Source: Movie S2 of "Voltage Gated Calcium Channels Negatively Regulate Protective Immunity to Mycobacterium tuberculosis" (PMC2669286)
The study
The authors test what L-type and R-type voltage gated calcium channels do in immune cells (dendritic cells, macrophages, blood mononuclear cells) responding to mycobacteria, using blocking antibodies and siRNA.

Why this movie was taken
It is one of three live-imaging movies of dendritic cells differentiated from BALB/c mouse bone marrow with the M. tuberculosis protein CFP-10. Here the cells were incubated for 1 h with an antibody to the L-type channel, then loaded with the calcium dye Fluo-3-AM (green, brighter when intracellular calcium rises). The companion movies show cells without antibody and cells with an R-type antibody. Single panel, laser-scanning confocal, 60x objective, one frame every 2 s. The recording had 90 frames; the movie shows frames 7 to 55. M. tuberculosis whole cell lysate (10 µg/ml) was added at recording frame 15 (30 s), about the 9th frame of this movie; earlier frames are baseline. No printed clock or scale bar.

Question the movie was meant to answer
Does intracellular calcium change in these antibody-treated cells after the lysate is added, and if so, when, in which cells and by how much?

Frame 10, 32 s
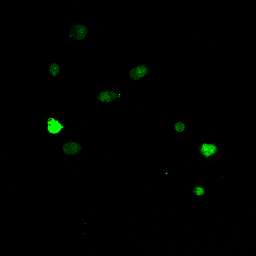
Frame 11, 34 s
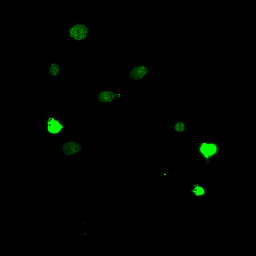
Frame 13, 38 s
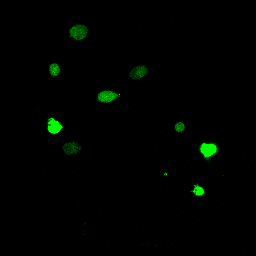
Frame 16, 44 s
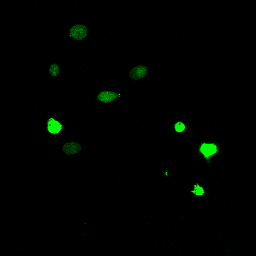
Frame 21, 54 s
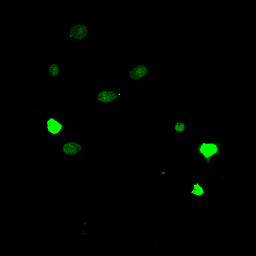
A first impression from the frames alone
Large calcium rises follow lysate although the L-type channel is bound by antibody. Frames: eight of nine cells rise after the lysate time, four of them to saturation. The notes record no comparable rise in the companion movie without antibody and recovering rises with R-type antibody. A simple entry blocker would be expected to reduce calcium signals. Inference: the antibody may remove a brake on store release or other entry, act as an agonist, crosslink Fc receptors (which can themselves trigger calcium signals in phagocytes), or prime cells that lysate or fluid flow then triggers.

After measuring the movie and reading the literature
Calcium rises in cells given L-type channel antibody
In one field, eight of nine dendritic cells given an antibody to a calcium channel lit up with calcium after a tuberculosis extract was added, while none of the untreated cells did so promptly; this is the source paper's own main result, and its cause is not settled by the movie.

The calcium rise is real, but it is one field. Eight of nine dendritic cells pre-treated with L-type channel antibody brighten to 2.0-3.0 times baseline, seven within frames 10-14 and one at frame 21. Three stay high, five give transients, and one cell is silent. Four cells clip, so their amplitudes are lower bounds. Outlines drawn from baseline frames alone give the same eight of nine. Drift is at most half a pixel and onsets are staggered, so focus or gain cannot explain it.

The companions agree. With R-type antibody nine of ten cells rise and then recover; without antibody none of 21 exceeds 1.13 times baseline in frames 9-25. Against a clean contrast, three of those 21 drift up late to 1.17-1.37, the R-type rise starts 12-18 s after the nominal addition, and control cells look punctate and vacuolated.

None of this is new. The source paper describes the movie as increased influx after L-type blocking, plots it in Figure S3 and makes the paradox its central claim. The nearest later papers I opened, from the same group, restate it.

The movie does not test the cause. It has no buffer-only, non-specific-antibody or Fab counterpart. The paper's other experiments favour loss of a channel brake: siRNA gives the same direction without any antibody, a transient remains in calcium-deficient medium, and TMB-8 or a PLC-gamma inhibitor reduces the response. In infected mice, non-specific antibody did not raise splenocyte calcium, whereas the channel antibodies did. I put reduced channel function at about 45%. Currents were not measured and one knockdown is slight. Fc-block is stated for the binding assay but not for the calcium assays, and the non-specific antibody hardly binds the surface, so bound IgG acting through Fc receptors remains open. So does flow: a dip and a displaced particle mark addition near frame 9, and in the R-type movie onset follows position (R2 0.79, nine cells), as a delivery front would also give.

One detail may correct the figure. The control's weak increase in Figure S3 follows whole-field brightness in Movie S1, while the cells stay flat or dim and the background doubles. That makes a background origin probable; the measured region is not stated, and the curve was read by eye.

Verdict: observation confirmed, mechanism partly supported by the paper and untested in the movie, result already in the source paper.

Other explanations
1. Surface-bound IgG (Fc receptor or channel crosslinking) primes the cells, about 22%. For: Fc-block is stated for the binding FACS but not for the calcium assays or movies; the non-specific anti-p65 hardly binds the surface (Fig S1c,f), so it does not control for bound IgG; PLC-gamma dependence also fits Fc signalling (established knowledge). Against: siRNA moves calcium the same way without antibody. Untested: Fab, Fc block.
2. Fluid addition triggers primed cells, about 15%. For: rises begin 2-10 s after nominal addition in 7 of 8 responders, with dip and particle motion; R-type onsets follow position (R2 0.79, p 0.0075, 9 cells), as a flow or delivery front would. Against: background in Movie S1 steps up from frame 8, suggesting an addition with no prompt cell response. Untested: buffer only.
3. Different dish, loading or cell state, about 14%. For: Movie S1 cells are punctate and vacuolated, with no positive control. Against: the FACS result has the same direction.
4. Antibody as agonist, about 3%. Against: siRNA and calcium-deficient results.
5. Optical artefact, about 1%. Against: staggered onsets, one silent cell, stable field.

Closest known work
Nearest: PMC2669286 (source, opened): same movie, same claim and direction. What is left as new is only the single-cell count and kinetics, and the probable background origin of the control's weak rise.
PMC4411123 (opened, passages): same group, restates that blocking L-type channels increased CRAC influx; studies CACNA1S expression.
PMC5056721 (opened, passages): same group, agonist BAYK8644 during infection suppresses macrophage responses; restates the calcium result, other readouts.
PMC3932444 (opened, passages): review, STIM1 activates Orai and inhibits CaV1.2; a link in the opposite causal direction, in excitable cells, no antibody.
PMC4010530 (not opened, abstract only): L-type channel expression in M. tuberculosis infection.

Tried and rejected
Rejected: duplicate frames, drift, and a spatial onset wave in the main movie; outline bias; background glow as the cause of the rise (1.89x after subtraction). Not settled: the R-type onset gradient. A text search in a check returned no match even for words present in the paper, so it was discarded and repeated with Methods read in full. Searches on channel drugs with mycobacteria, Cav1.2-ryanodine receptor in dendritic cells, Cav1 in immune cells and Fc receptor calcium gave nothing closer. Antibody epitopes could not be checked.

